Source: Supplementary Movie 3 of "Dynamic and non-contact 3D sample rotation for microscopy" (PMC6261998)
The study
The authors put magnetic material into or next to samples (zebrafish embryos and larvae, fixed mouse embryos, Artemia) and apply magnetic fields from outside, to test whether sample orientation can be controlled during light microscopy.

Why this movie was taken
It is a basic test in live zebrafish embryos about 4 h after fertilization, before electromagnets are used. Superparamagnetic beads (2.8 µm across; about 1 nl of a 5 mg per ml suspension) were injected into the yolk. Each embryo lies inside its fluid-filled chorion, about 1.2 mm across. A permanent magnet is used as the field source. The view is bright-field, a single panel with four embryos in a row and no fluorescent marker. The compact dark spot in each embryo is presumably the injected bead mass, and a dark object entering the field may be the magnet; neither is labelled in the frames. No clock or scale bar is printed, and the genotype, frame interval and playback speed are not stated.

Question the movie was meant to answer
What, if anything, happens to bead-injected embryos inside their chorions when a permanent magnet is applied?

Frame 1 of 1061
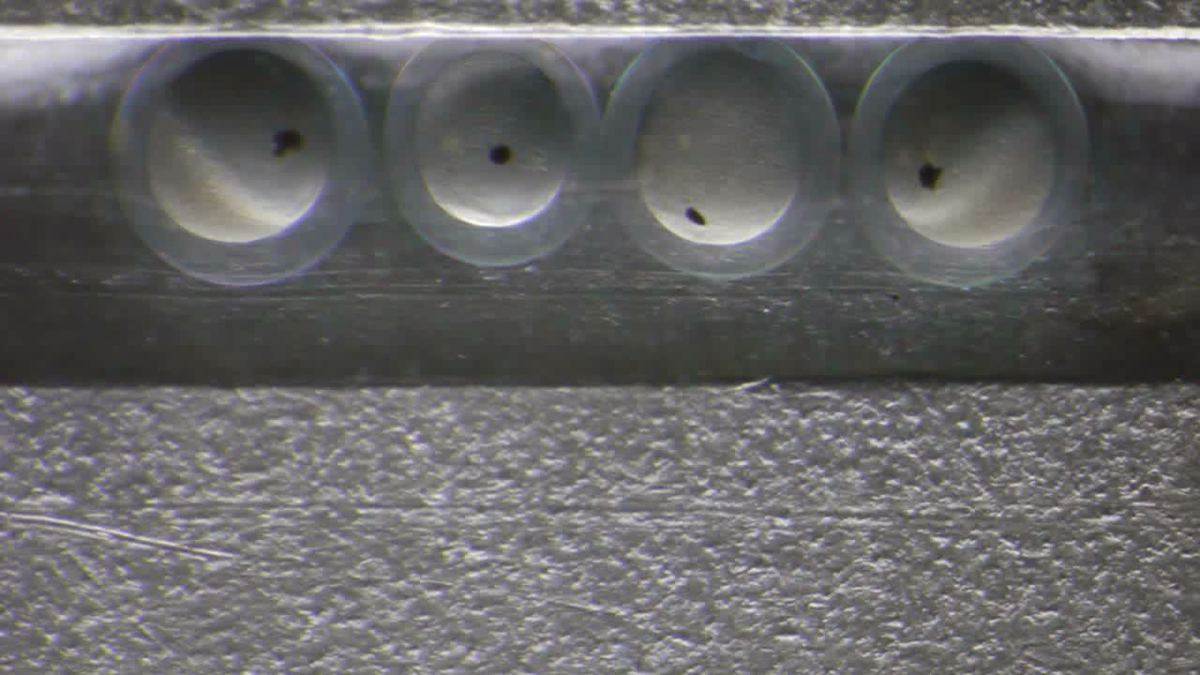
Four zebrafish embryos each float inside a fluid-filled chorion, seen here as a pale rim separated by a clear perivitelline space from the rounder body within. At about 4 h after fertilization, an embryo is a cap of blastoderm cells sitting on one very large yolk cell. A pale band crosses the first and fourth bodies and could lie along the border between cap and yolk, but it cannot yet be identified, and no border shows in the other two. Nerve and muscle have not formed at this age, and spontaneous coiling is known to begin only at about 17 h (PMC8492062), so the embryo cannot turn itself quickly. The perivitelline fluid cushions it and should let it rotate with little resistance.

The injected beads are superparamagnetic, so they should carry a net moment only while a field is applied. If the viscous yolk holds the bead mass in place, a pull on this off-centre load would turn the whole embryo. Otherwise the mass could be dragged through the yolk, or the embryo could shift bodily within its chorion. The movie can help separate these outcomes.

For now the embryos share no common orientation. The presumed bead mass lies to a different side in each, near the middle of the second and close to the margin of the third. Each mass is compact, so the beads have stayed clumped rather than dispersing through the yolk. No magnet is evident, making this a probable no-field baseline.

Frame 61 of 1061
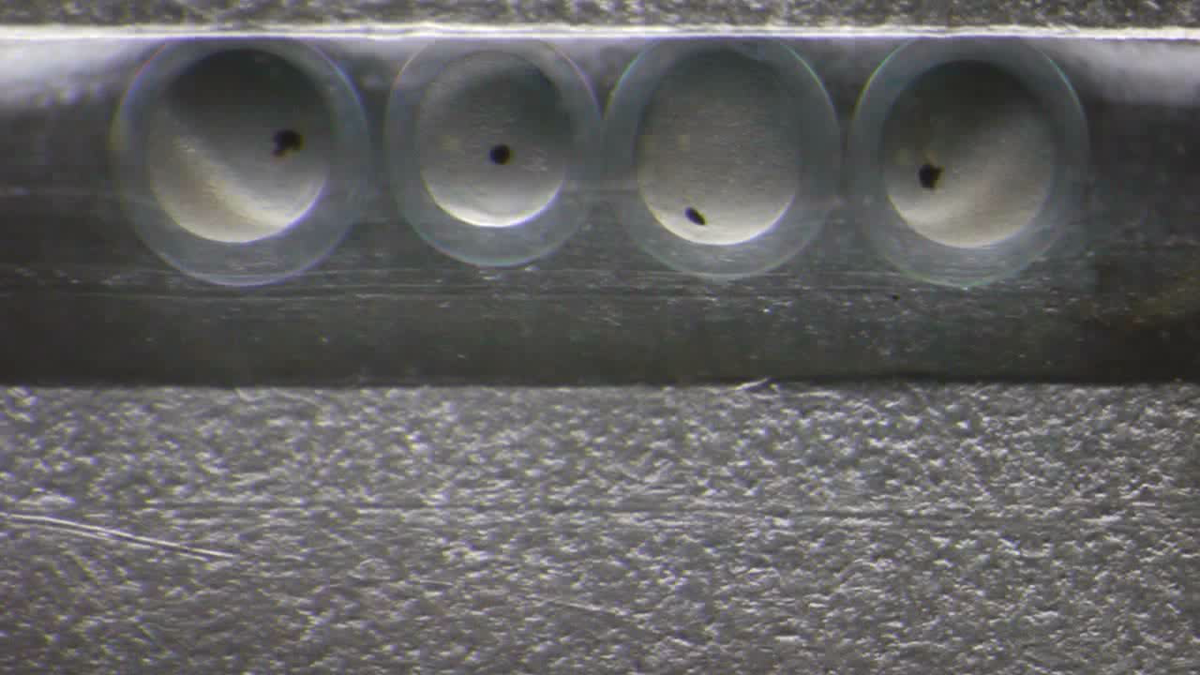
All four embryos stay at rest within their chorions. Each presumed bead mass keeps its place and outline within the yolk, and no embryo turns or shifts toward its chorion wall, so over this stretch neither the embryos nor their bead loads drift detectably. This supports the earlier reading of a no-field baseline, since still no magnet is visible, although a weak field from outside the view cannot be excluded.

The bead masses also sit in different directions from each embryo's centre and hold there. Gravity is therefore not visibly swinging these loads to a shared side in the plane of view, though a mass already settled toward the bottom, along the line of sight, would look just as still. Slow cell movements of the blastoderm could continue unseen at this magnification. Any later rapid turn would stand out clearly against this stillness.

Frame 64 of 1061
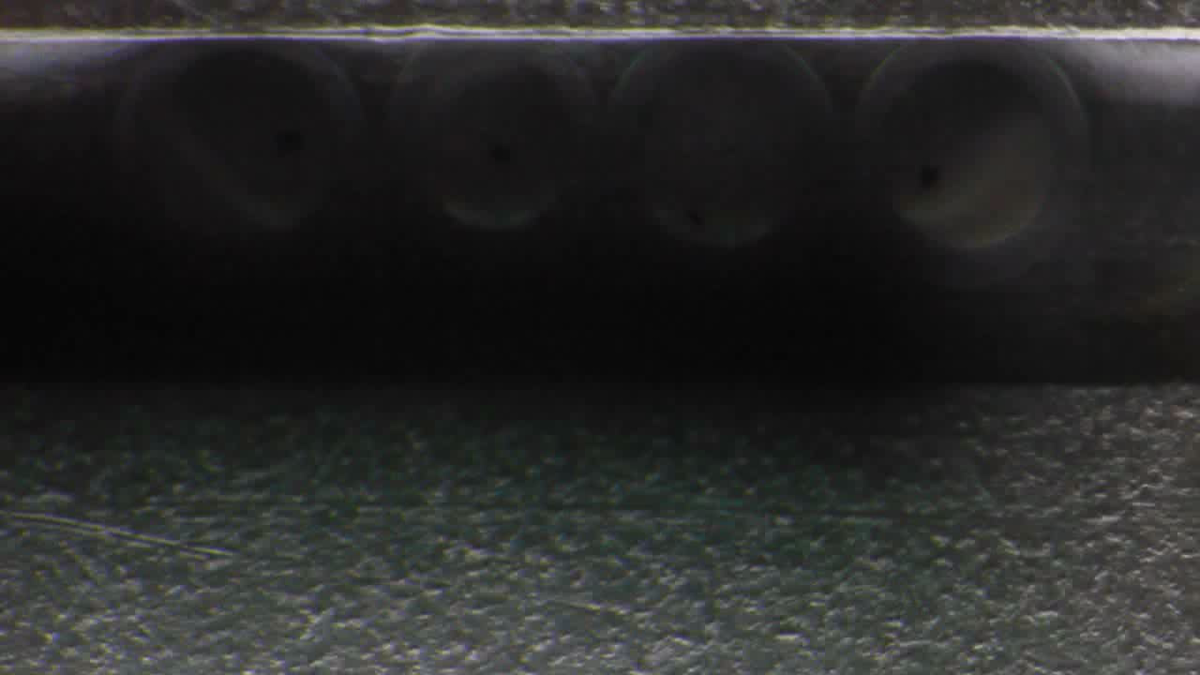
The embryos have not responded yet: each presumed bead mass holds the same place within its yolk, and no embryo turns or shifts in its chorion. The sudden darkening is a shadow that crosses the stage and then falls over the embryos within about three frames, so it reflects blocked light rather than any change in yolk or cells. Something is passing between the lamp and the sample, probably the magnet or the hand carrying it, although no magnet can be seen.

If it is the magnet, the no-field baseline may be ending here. The bead masses would begin to magnetize as soon as the field reached them, but field strength and gradient fall steeply with distance, so the pull may still be too weak to overcome viscous drag within the chorion. Alternatively, too few frames have passed for a turn to show. The stillness also argues that the disturbance casting the shadow has not jolted the embryos, which would help in attributing any later rotation to the field.

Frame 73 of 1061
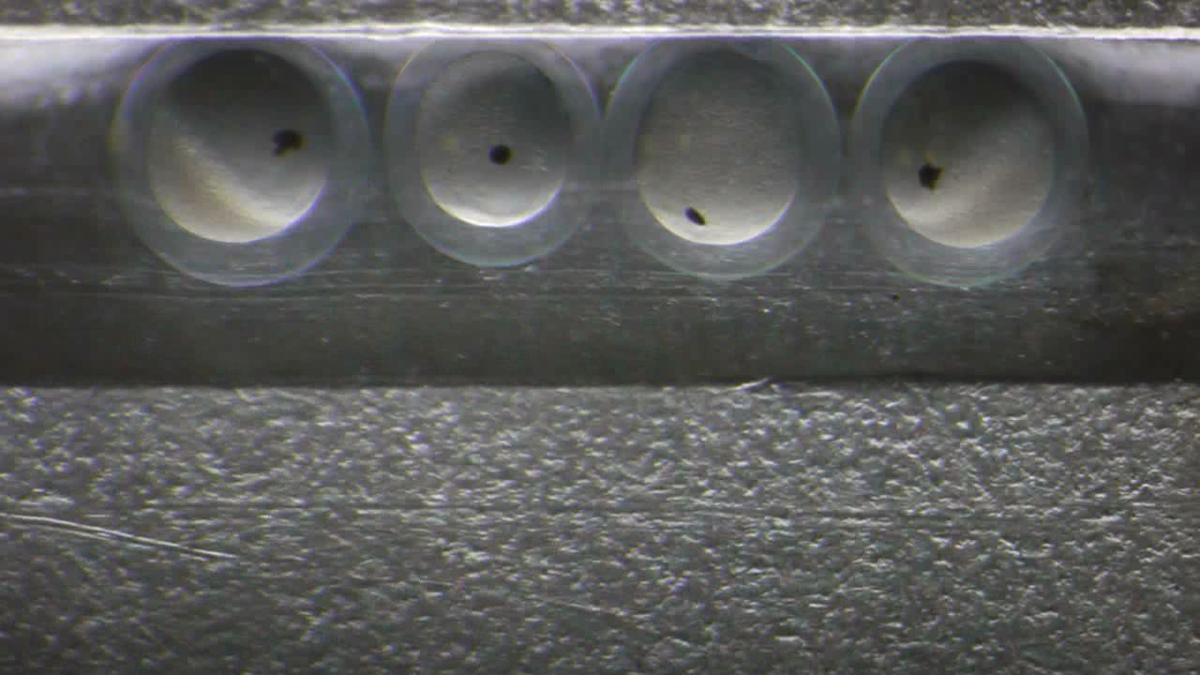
The embryos come through the shadow in the orientation they had before it. Once the light returns, each presumed bead mass sits at the same place in its yolk, and each embryo keeps its position within its chorion. The embryos were nearly hidden at the darkest moment, but a turn there would probably have left a trace. In viscous fluid an embryo stops where the torque stops, and only a weak pull such as gravity could bring it back, unlikely within a few frames.

So the passing object exerted no effective torque. It may have been a hand or tool, or a magnet too distant or too brief to overcome drag; the earlier suggestion that the baseline was ending is therefore unconfirmed. Superparamagnetic beads should lose their moment once a field is gone, so a passing magnet should leave no lasting magnetization. The magnet could also now be waiting just out of view, with its field still too weak at the embryos.

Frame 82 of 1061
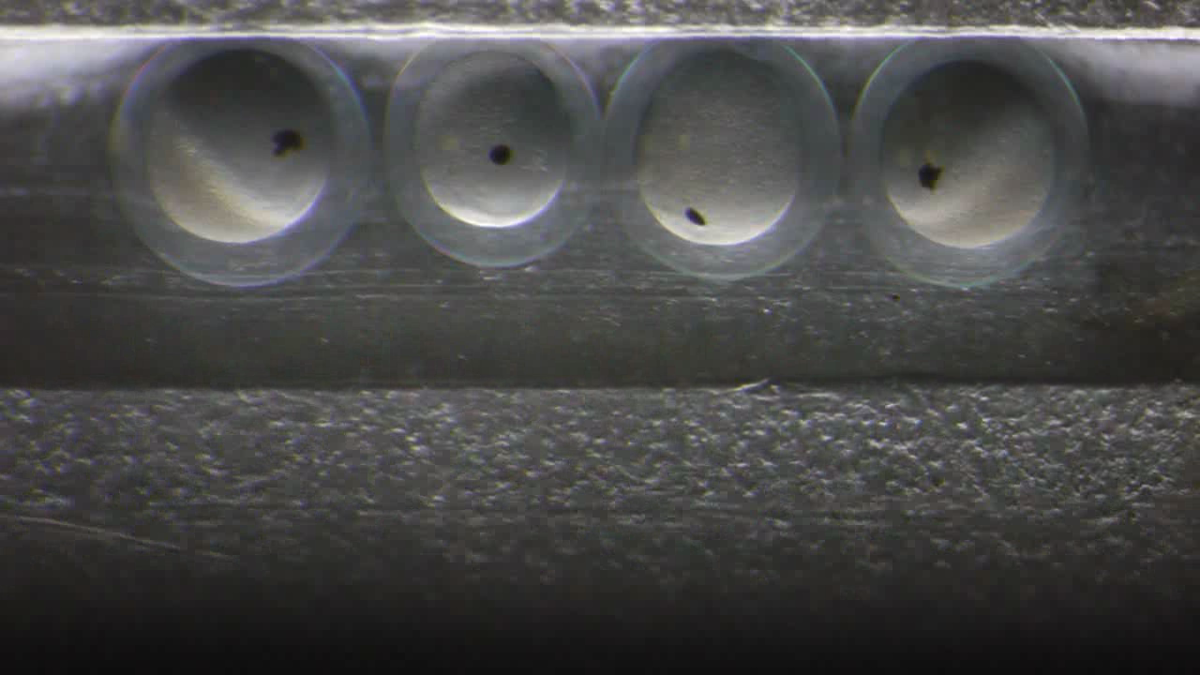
The embryos still do not respond: over these nine frames each presumed bead mass holds its place in the yolk, and no embryo turns or shifts in its chorion. A second shadow is now advancing more gradually, from the side away from the wall beside the chorions, and has not yet reached the embryos. It is probably cast by the magnet or the hand carrying it, so any field at the beads may still be too weak to overcome viscous drag.

The approach does set up a test. If a magnet comes from that side and the yolk holds the beads, each embryo should rotate until its load faces the magnet. The third embryo's load already lies toward that side, so it should need little turning, while the others should need larger turns, including a roll out of the plane of view if the second's central-looking mass lies above or below its centre. A shared disturbance of the fluid would not predict such load-dependent turns.

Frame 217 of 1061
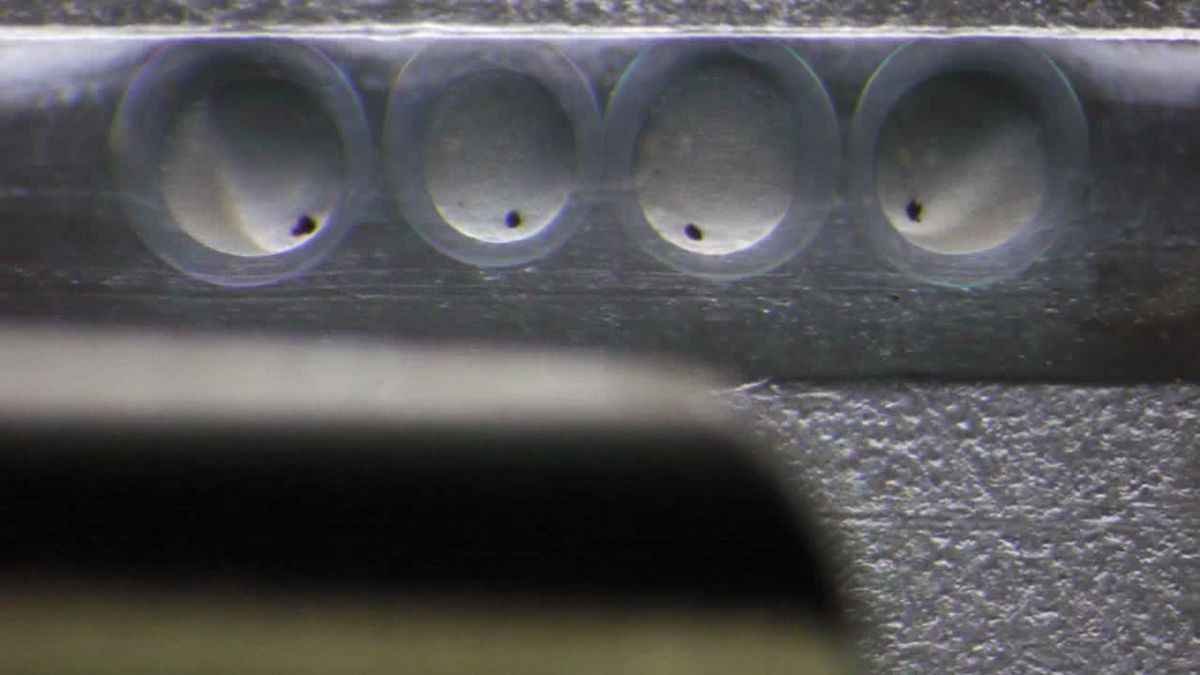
The bead loads now respond to a field: all four bead masses end up on the side of the yolk facing the approaching object, presumably the magnet. They are still through the early approach and begin a slow creep at about frame 150, before the object is at its closest. All four then turn fastest together, near frame 187, as it closes in to its nearest position at about frame 200. This acceleration is what a gradient force rising steeply at short range would give. The loads keep moving toward the magnet more slowly even as it backs off slightly.

In the first embryo, the pale band across the body tilts in the same direction as its load, so the yolk holds the beads well enough for the whole embryo to turn. The second embryo's central load travels to the margin, and a faint yolk speck beside it travels along at nearly constant spacing, so this is probably a roll out of plane and not a drag through yolk. The third, already aligned, barely turns, as predicted.

The bodies also shift toward the object, by roughly 40 to 80 µm if each chorion is about 1.2 mm across, while the chorions stay put, so the pull moves embryos within the perivitelline fluid. Their outlines stay smooth, with no visible yolk rupture.

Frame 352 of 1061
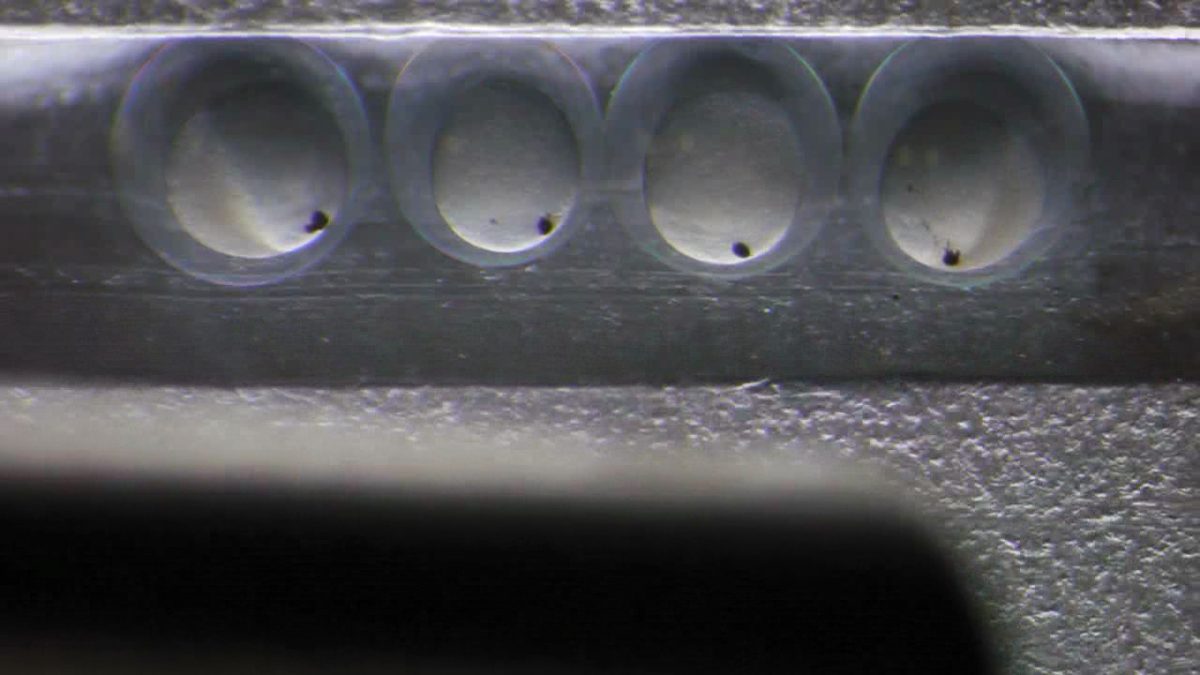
The embryos now follow the moving magnet. While the presumed magnet scarcely moves, the loads turn little, but all four bodies drift a little further toward it, carrying their loads along and narrowing the gap to the chorion wall. As the magnet's end slides along the row past the fourth embryo, the loads swing the same way, farthest in the third and fourth. When the end draws back, those two loads partly reverse, while the first two stay almost put. Orientation therefore tracks field direction, with embryos near the magnet's end sensing its changes most, probably because the gradient bends most there. The reversal is incomplete, as expected while the end is still beyond where the slide began.

In the fourth embryo, the pale band swings upright as its load moves to the side facing the magnet. In the third, a pale patch comes into view on the side of the body opposite the load. Both strengthen the case that the yolk holds the beads and the whole embryo turns. Specks and a thin streak beside the fourth load become clearer, perhaps stray beads rolled into view or a few pulled through yolk. The fourth body also shifts toward the magnet within its stationary chorion.

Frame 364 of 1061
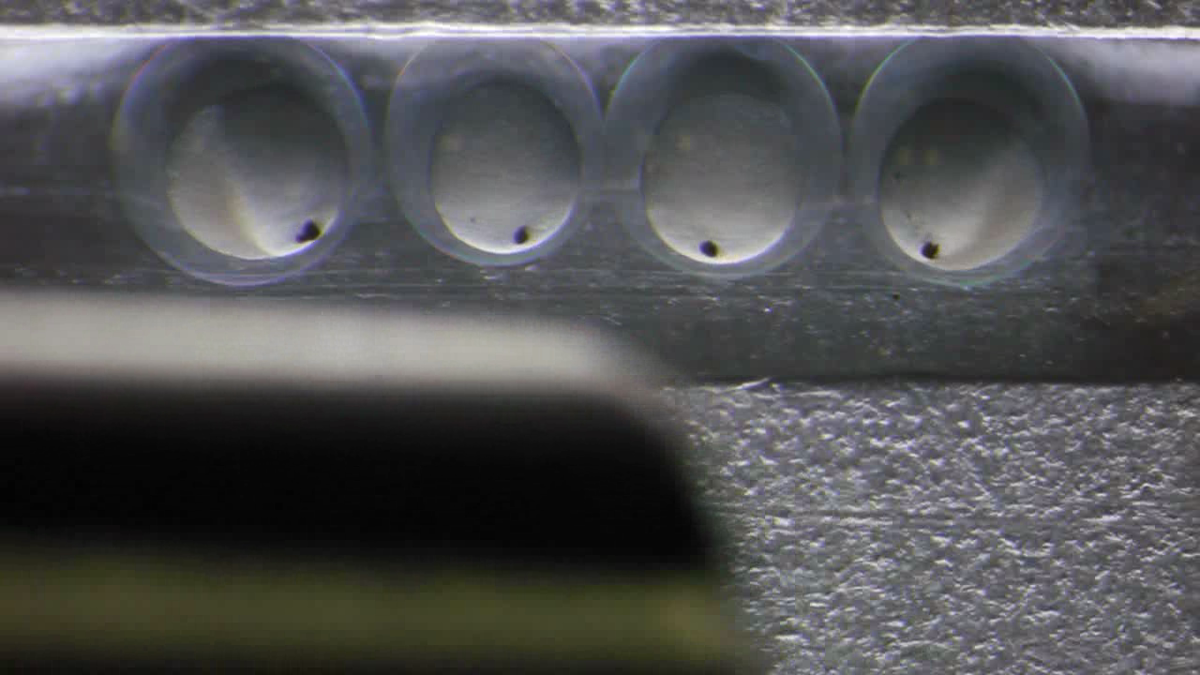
The embryos reorient again as the presumed magnet moves closer and its end slides back along the row from the fourth embryo toward the third. All four bead loads swing in the direction of that slide, barely at first and then faster as the magnet nears, as expected if the pull rises steeply at short range. The first embryo turns least. The loads now point inward toward the magnet's end, the first two from one side and the last two from the other, so that end probably acts as a pole where the field is concentrated.

In the second embryo, a small speck in the yolk travels with the load and nearly keeps its spacing. In the fourth, the specks and pale band also shift with the load. This favours rotation of the whole embryo and weakens the idea of beads being dragged through yolk. The chorions stay put, so the turning occurs within the perivitelline fluid.

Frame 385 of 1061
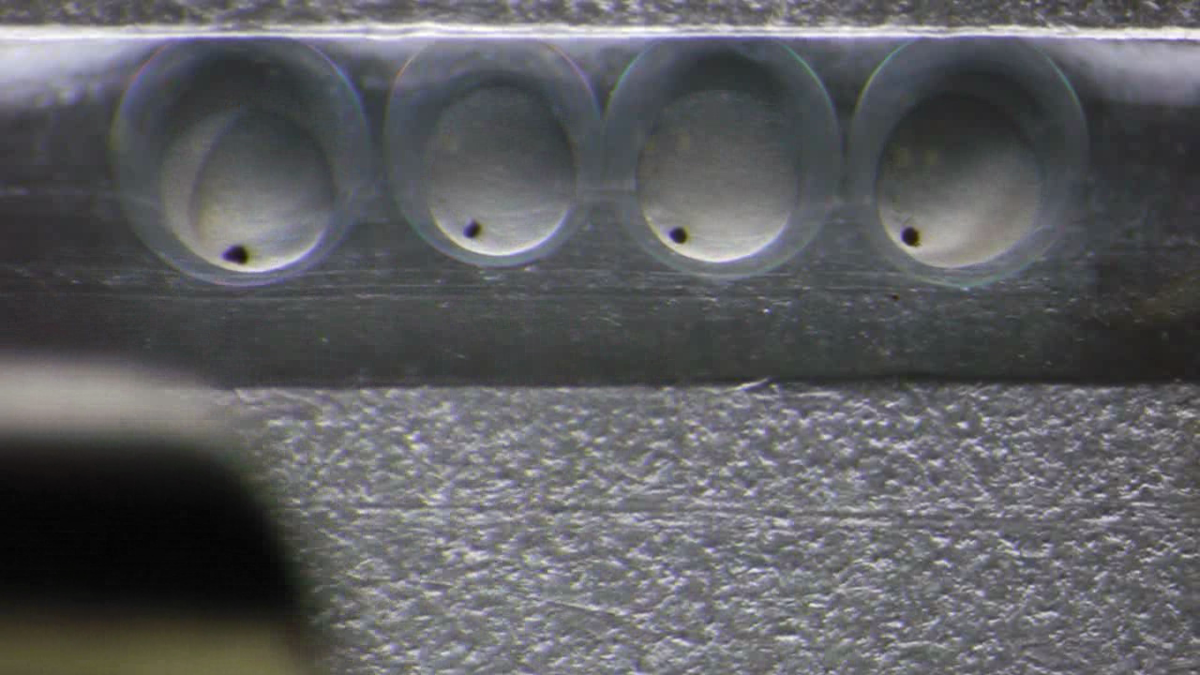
The embryos keep tracking the presumed magnet as its end slides back past the second embryo toward the first and draws away from the row. All four bead loads swing toward that end, farthest in the first embryo and progressively less toward the fourth. The first turned least in the previous interval, so its weak response then probably reflected its distance from the end, not a smaller load or greater drag. This supports the idea that embryos nearest the end sense the largest change in field direction.

The second to fourth turn fastest early and then slow to a creep in the same direction, while the first keeps turning faster. Probably the pull on those three fades or changes direction little as the end leaves. None springs back, so no elastic recoil is evident.

In the first embryo, the pale band becomes a curved boundary enclosing a paler crescent, suggesting that the whole body turned, perhaps partly out of plane. A crescent capping a rounder mass is how the blastoderm on its yolk looks from the side at about this age, so the crescent is probably blastoderm, though no label confirms it.

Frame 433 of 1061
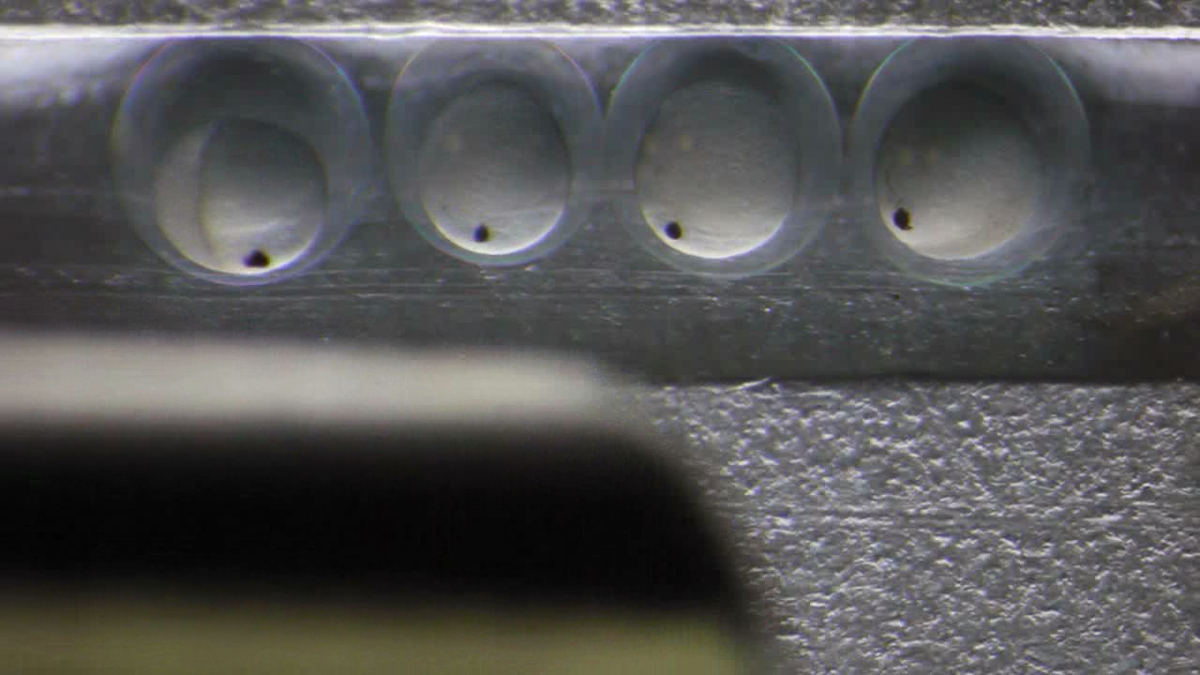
The embryos reverse their rotation when the presumed magnet reverses its path. As its end draws away past the first embryo, all four loads swing toward that side. As it returns, the loads turn back in sequence: the first embryo leads, then the second and third, while the fourth keeps turning the original way and barely starts back at the end. The first two overshoot their starting orientation, the third nearly regains it and the fourth stays displaced. Each embryo therefore appears to reverse when the end's approach changes its local field direction, not at one shared moment, which argues against a common jolt or fluid flow.

The second to fourth embryos kept creeping while the end was far away, so their earlier slowing more likely reflected little change in field direction than a lost pull.

In the first embryo, the curved boundary tilts and returns with the load, again favouring whole-body rotation. The loads stay compact and the body outlines smooth, so the yolk probably anchors the beads through repeated reversals without visible damage.

